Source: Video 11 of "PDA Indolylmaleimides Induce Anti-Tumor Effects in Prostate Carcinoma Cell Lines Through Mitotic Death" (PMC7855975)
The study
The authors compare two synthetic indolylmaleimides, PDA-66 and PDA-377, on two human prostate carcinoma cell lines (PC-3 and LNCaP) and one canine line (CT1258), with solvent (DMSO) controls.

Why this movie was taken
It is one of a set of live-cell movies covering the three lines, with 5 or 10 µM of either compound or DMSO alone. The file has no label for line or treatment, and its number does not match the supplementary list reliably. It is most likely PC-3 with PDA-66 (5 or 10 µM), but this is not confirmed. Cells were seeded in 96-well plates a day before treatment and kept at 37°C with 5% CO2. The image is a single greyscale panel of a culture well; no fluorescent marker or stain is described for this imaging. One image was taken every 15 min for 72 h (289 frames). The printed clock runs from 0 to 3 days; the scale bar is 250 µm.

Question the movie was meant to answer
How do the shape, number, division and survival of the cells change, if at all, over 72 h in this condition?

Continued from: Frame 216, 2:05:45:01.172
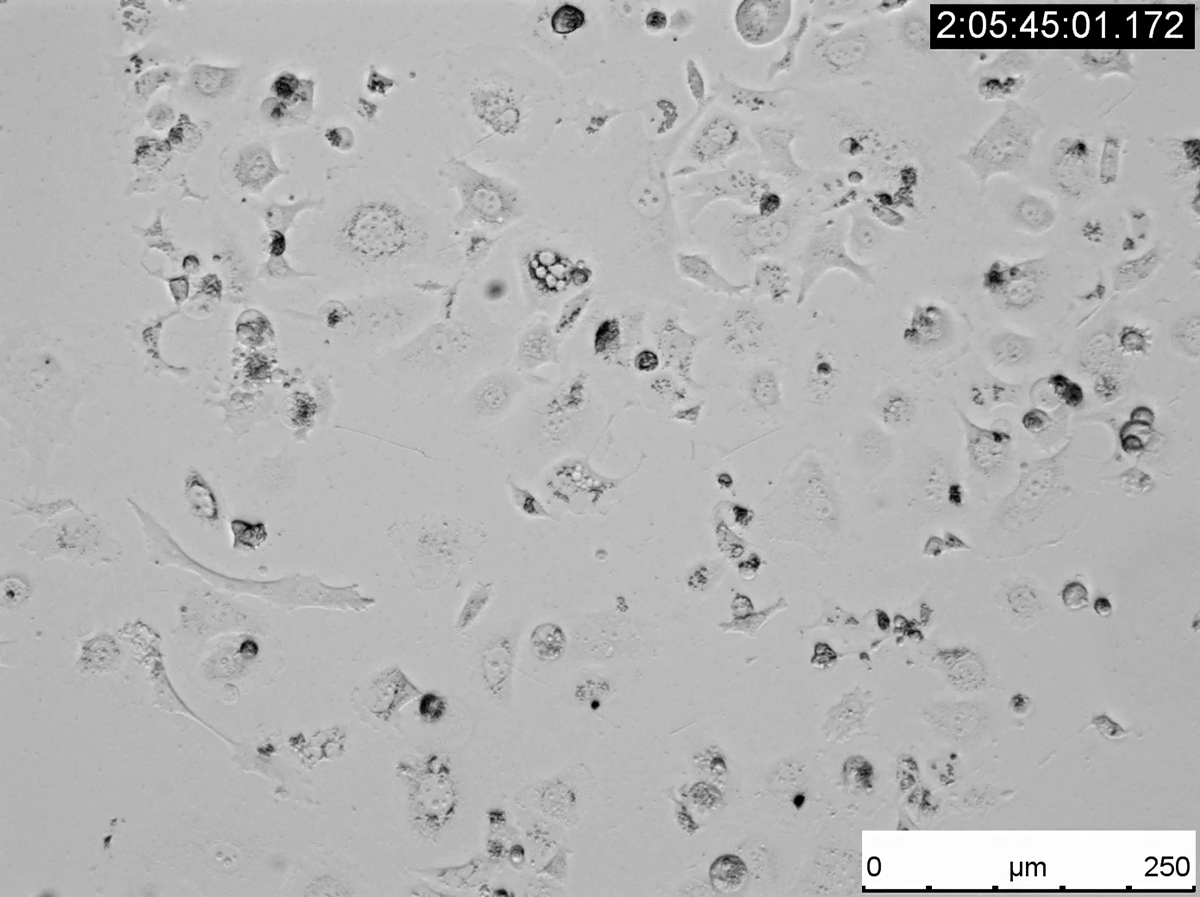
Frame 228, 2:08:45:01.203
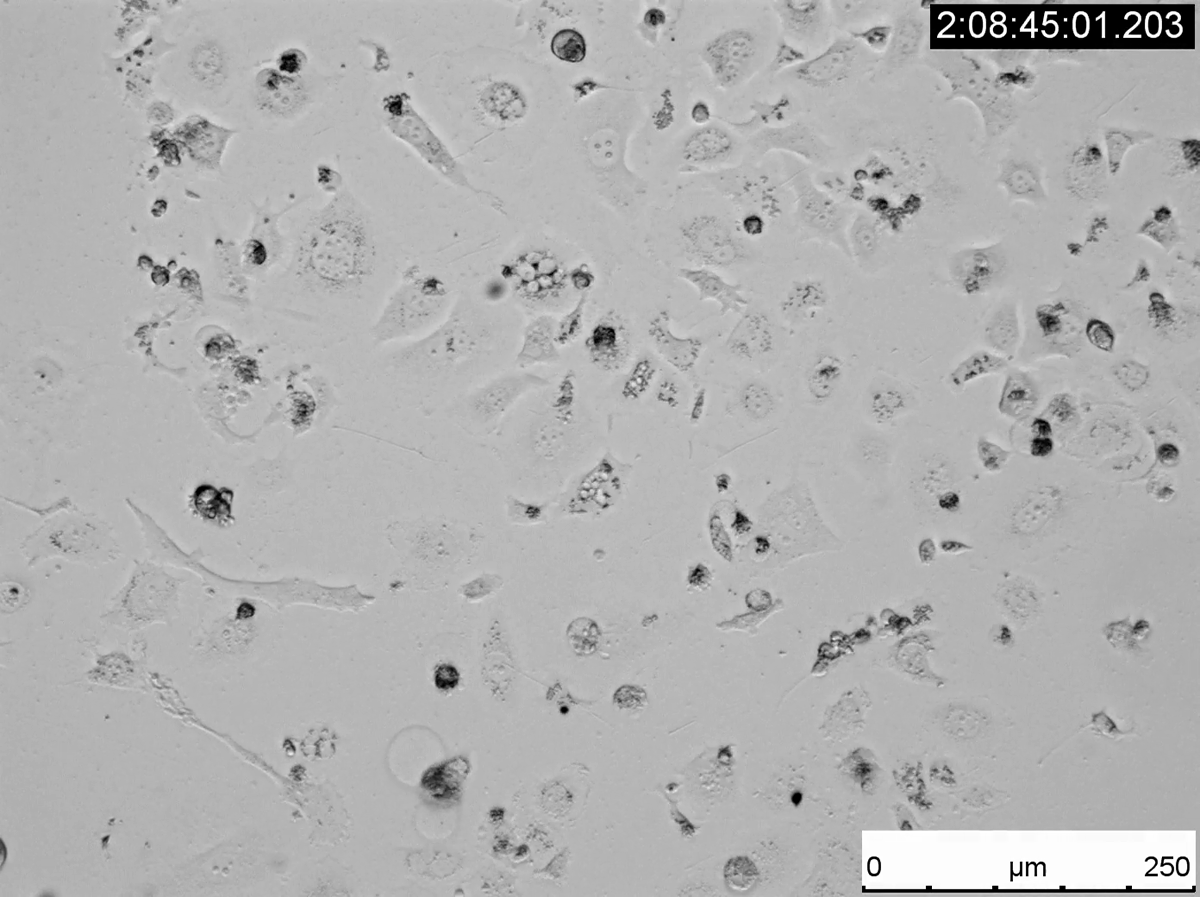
Death of spread cells is now more conspicuous than slippage, and I see no clear new smooth sphere settling into arrest. A large granular lower cell is flat at 05:45, contracted and dark at 06:00, and swollen into huge clear blisters by 06:45, which persist. Such ballooning suggests failing membrane and volume control, probably necrosis-like or late apoptotic. The narrowed left-hand oval stays intact until 07:45, then becomes a dark, lobed cluster with its collapsed sister by 08:15. Both products of the nearly two-way exit at 21:15 have now failed, 7.5 and 11 h after it, so even this most division-like exit was not viable.

Slippage at the far right is mixed: its lobed cluster resolves by 06:15, and a broad granular cell spreads there beside a dense ball by 07:15. That is probably a surviving, abnormally large product, although neighbours crowd the lineage.

Other survivors still polarise: the polygonal upper-centre cell elongates and migrates up-left, carrying or touching dark debris at its front. The lower vacuolated body regains clear spaces, further favouring vacuoles over micronuclei.

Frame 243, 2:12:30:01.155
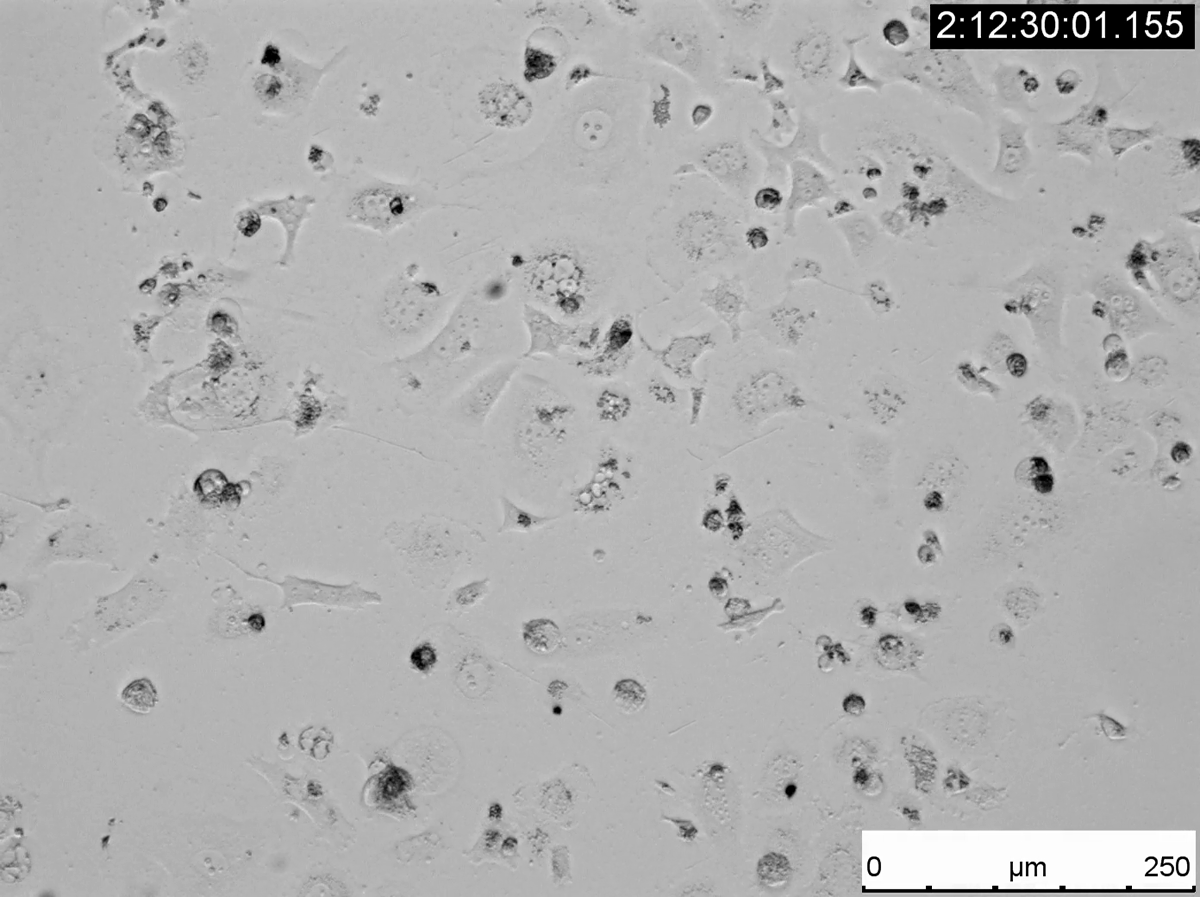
Death of the abnormal survivors remains more prominent than mitotic exit. The dense ball at the upper edge, already far darker than the arrested spheres, never re-spreads and becomes a dense mass under a clear blister by about 10:30; this looks like late breakdown of a cell that had already failed rather than a fresh death in arrest. A thick-edged oval at far right blebs by 09:30 and remains as small, blistered bodies. A flat, granular lower-right body condenses into a dark ball by 09:30.

The ballooned lower cell loses its largest blister by 10:30 yet stays dark; leakage or collapse fits better than recovery.

At lower left, the upper end of a long, stretched cell or linked pair rounds into a sphere by 10:30 as its strand detaches and retracts. This could be adhesive release, a severed fragment or mitosis.

A giant granular cell crawls over 100 µm toward the left-hand debris, so survivors, though probably polyploid, can stay adherent and motile. I see no normal two-way division.

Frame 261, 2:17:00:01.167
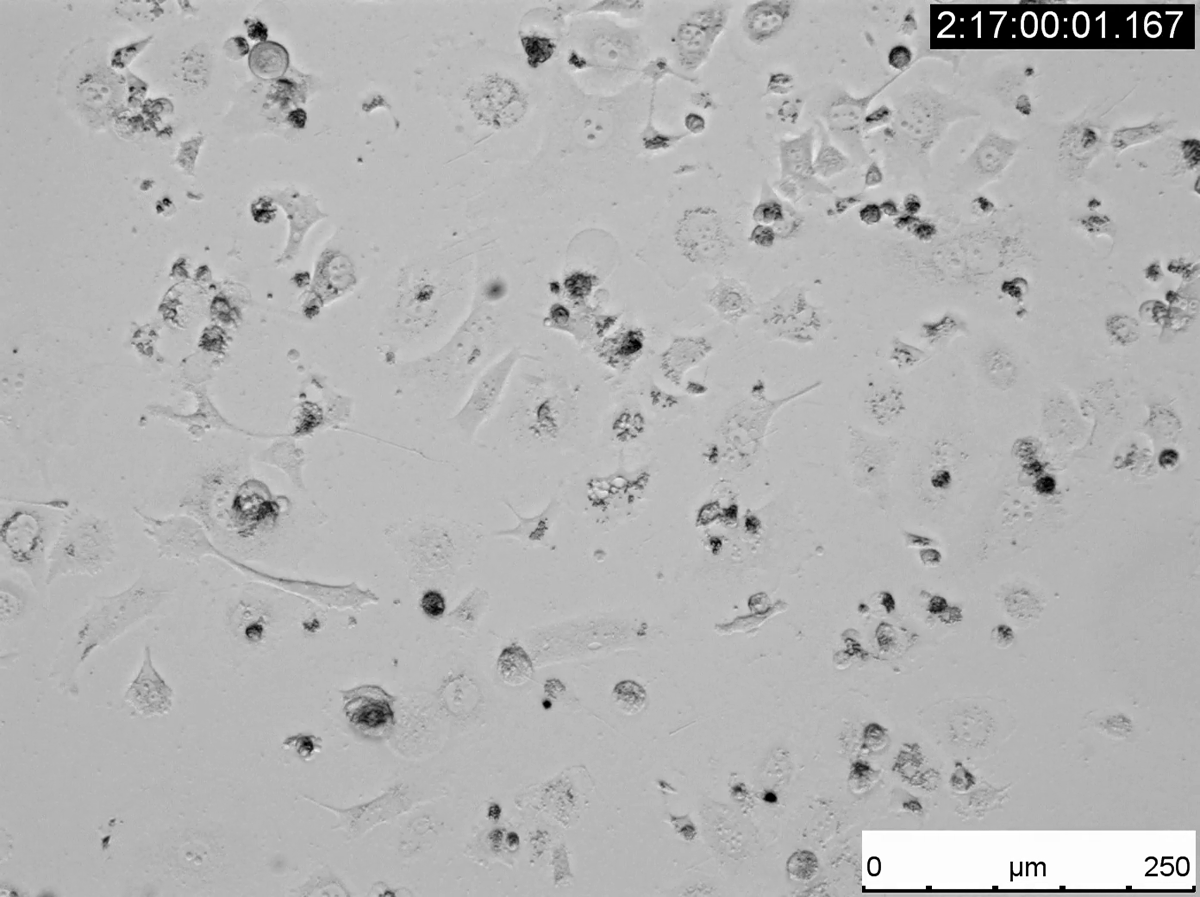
Death and migration of abnormal survivors now dominate, with little rounding that I would call mitotic. The large vacuolated cell in the upper centre keeps its compartments until 13:15, darkens by 14:00 and is condensed by 14:45; a faint, balloon-like blister surrounds it at 17:00. Vacuolation therefore probably preceded terminal failure here, with contraction followed by loss of membrane and volume control. A small blistered body at lower left also collapses into a dark remnant after 16:15.

The giant granular cell reaches the left-hand debris by 14:00 and spreads around it by 17:00; contact is clear, engulfment is not. The ballooned lower cell shifts with its flat neighbour, so it is probably being carried.

The lower-left sphere stays round for about six hours, then tapers by 17:00 without cleaving, favouring adhesive release over mitosis, though uncleaved slippage remains possible. A smooth upper-left sphere appears by 15:30 beside dark bodies; it could be a late arrested cell or a blister.

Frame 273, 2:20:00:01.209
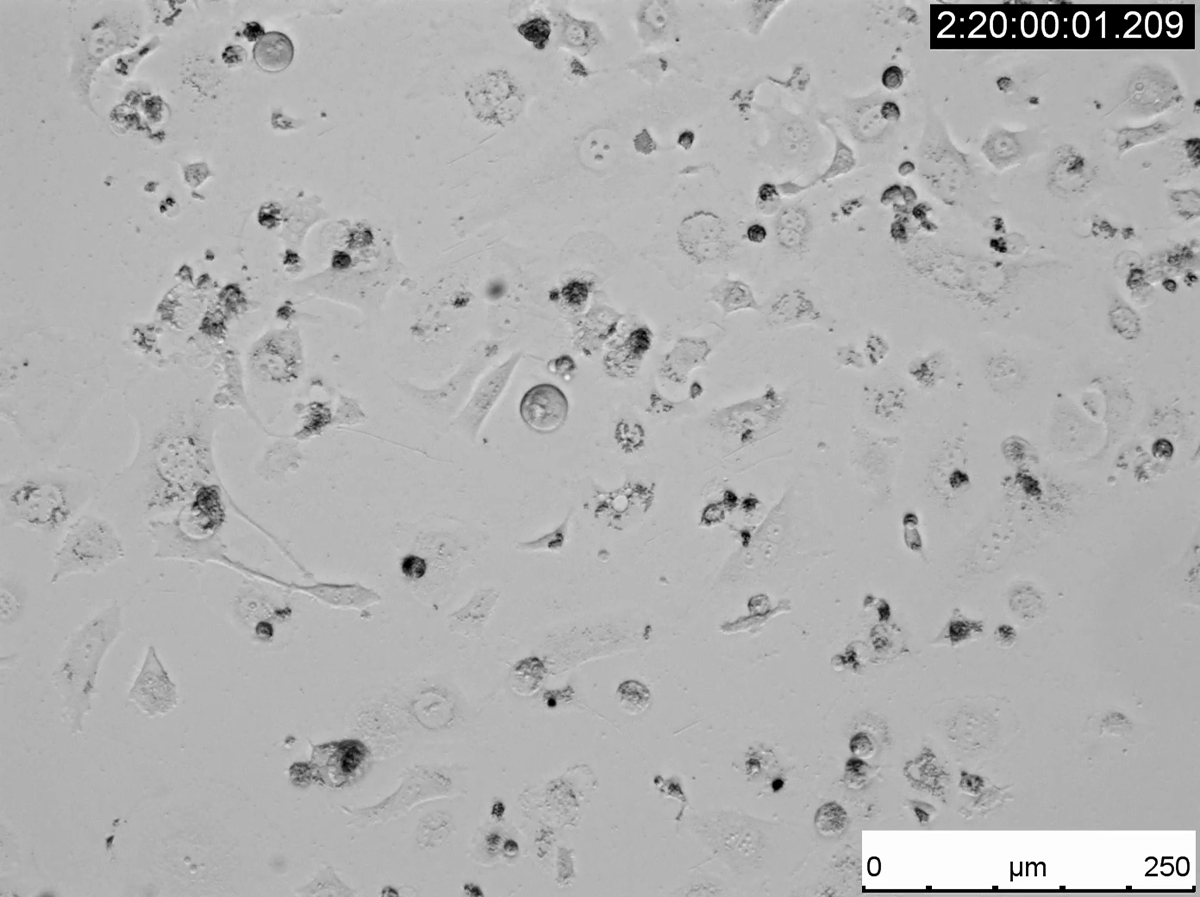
At least one large survivor rounds up again at 68 h, so mitotic-like entry has not stopped. The spread, granular cell just below the central debris is still flat at 19:30, then becomes a smooth sphere roughly 35 µm across by 20:00. Its size fits a polyploid cell re-entering mitosis, but only time will separate arrest from stress rounding.

The upper-left sphere has stayed smooth for over four hours. It now stands apart, as a flat cell seems to crawl away carrying the dark bodies beside it. This favours a whole arrested cell over the blister I allowed.

Motile survivors also rearrange the dead. The giant left-hand cell shifts with its debris and ends up with a thin process stretched toward its spindle-shaped neighbour; engulfment remains unproven. The lower dark body is dragged by a tapering flat cell. The upper-centre corpse's faint balloon is no longer visible, consistent with rupture. The lower-left tapered cell stays uncleaved, and I see no normal two-way division.

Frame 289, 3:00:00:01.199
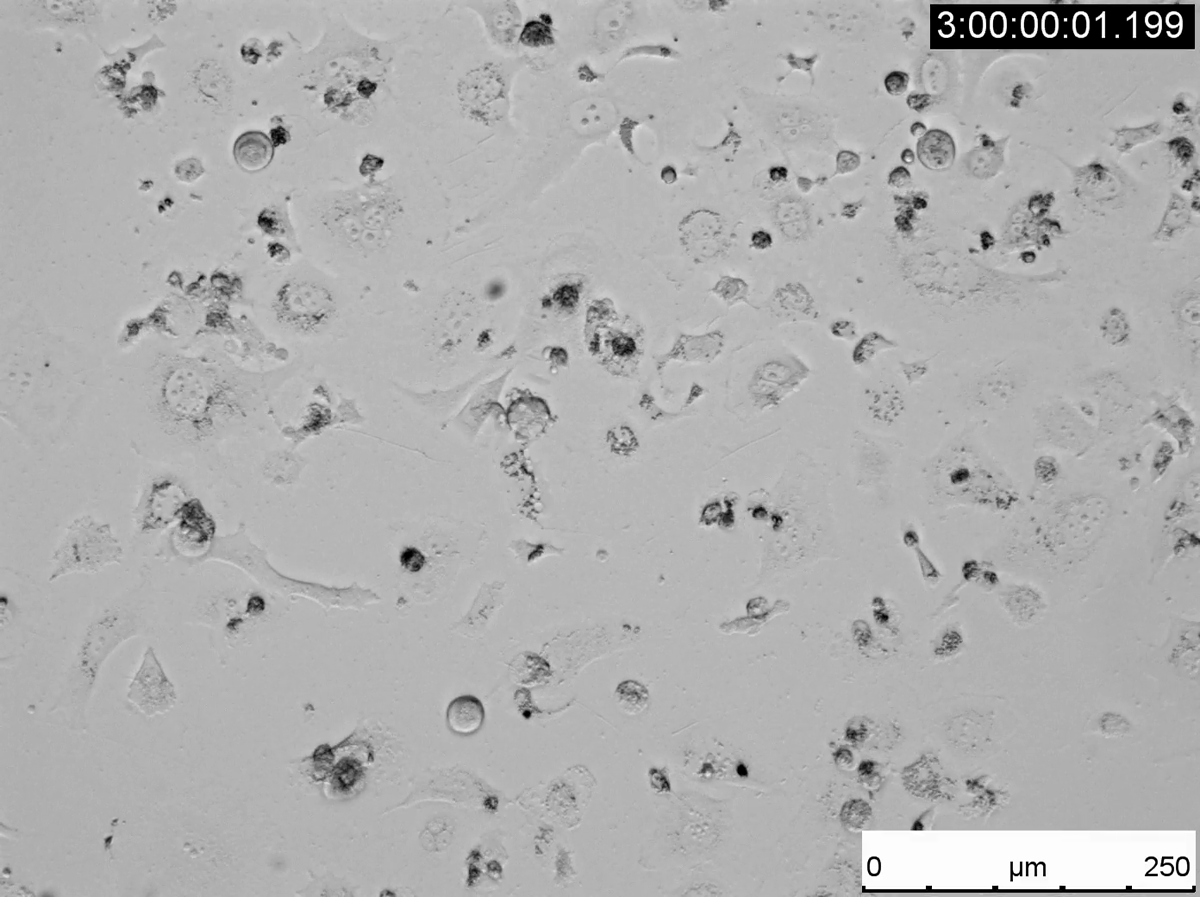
Large survivors are still entering and leaving a mitotic-like state as the movie ends at 72 h. The sphere below the central debris stays smooth until at least 23:15, then becomes lobed and blebbed by 00:00. Over three hours of rounding before cortical contraction favours arrest and slippage over brief stress rounding, though its fate is unrecorded. A flat lower-centre cell rounds by 20:45 and a broad upper-right cell by 22:00; neither splits. The upper-left sphere remains round after more than eight hours.

Other survivors are motile: one carries dark bodies roughly 100 µm upward. A broad cell beside the upper-left sphere shows several clustered, nucleus-like compartments by 22:45, as expected after failed division, though stain is needed. The giant left-hand cell withdraws its process and leaves the main debris behind, weakening the engulfment idea.

I saw no convincing normal division in 72 h: cells apparently cycle without proliferating normally, yielding death or abnormal, probably polyploid survivors.

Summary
These adherent carcinoma cells must round up, build a microtubule spindle, divide and re-spread. Here rounding works but division apparently does not. From about 90 mostly spread cells at the start, the rounded pool grew to just over 40 by 11:15 as cells entered one by one; several that could be followed stayed round for about 7 to 15 h. That favours spindle-checkpoint arrest, although spindle failure was not seen directly.

From about 06:00, cells left arrest through violent blebbing and lobing. They re-spread as unequal bodies, or drew back into one flat cell, as expected from mitotic slippage with misplaced or regressed furrows. Exit outpaced entry from about 12:00, paused near balance at 31–40 h, then left about five clear spheres by 53:45.

The first clear death of a slipped product came at 16:30, and delayed death became prominent from about 39 h: fragments and large spread cells condensed, blebbed or ballooned. At 72 h, broad granular survivors lay among dark remains. Some still crawled, and a few rounded again after 68 h.

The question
The movie answers this partly. Shape changes clearly: small spread cells (00:00:00) become spheres (peak near 11:15), then lobed clusters and flat bodies (17:00 to 1:02:45), and finally very large cells amid debris (2:05:45, 3:00:00). I saw no convincing normal division; the nearest were two-way splits around 1:21:15, and both products of the best one collapsed within 11 h. In an unlabelled companion movie of a proliferating culture, cells split cleanly in two about 40–50 min after rounding, so such divisions would be visible at this sampling. It is not a confirmed matched control. Survival falls late, but many cells remain attached at 72 h. Number is unresolved, because fragments inflate body counts and cells cross the field edge. Without a treatment label, the cause cannot be assigned. Microtubule impairment by PDA-66 would fit: it depolymerises tubulin in vitro, and transcript changes in treated lymphoma cells suggest spindle-checkpoint activation (PMC5085236). Spindle, DNA and death markers are absent here.

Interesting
1. Large survivors round again. A broad cell below the central debris rounded by 2:20:00 and was lobed at 3:00:00. Polyploid cells may be re-entering mitosis with the checkpoint still active. Moderately confident; stress rounding remains possible. Test with H2B and FUCCI reporters, lineage tracking and DNA content.

2. Some slipped products die hours after re-spreading. The giant cell that exited at 09:45 lost its main product at 16:30; two products of the sphere that broke up at 1:17:00 collapsed by 1:23:30 and 2:00:15; the two nucleated cells from 1:21:15 failed at 2:04:45 and 2:08:15. That is about 6–11 h after exit. Unequal chromosome sets or death signals built up during arrest could set the delay. The delays are clear, but these are selected cases and the cause is a guess. Test by following every exit, relating arrest length to fate, with chromosome and caspase reporters, p53 status and BCL-xL or MCL1 manipulation.

3. Clear compartments can precede death. The upper-centre cell left about 12 h of rounding at about 2:01:00, was vacuolated until about 2:13:30 and condensed by 2:14:45. Macropinocytic or endolysosomal swelling, perhaps methuosis-like, is possible, and increased vacuolisation is reported in PDA-treated lymphoma cells (PMC5085236). Low to moderate confidence, since micronuclei are not fully excluded. Test with DNA dye, dextran uptake, LAMP1 and a membrane-integrity dye.

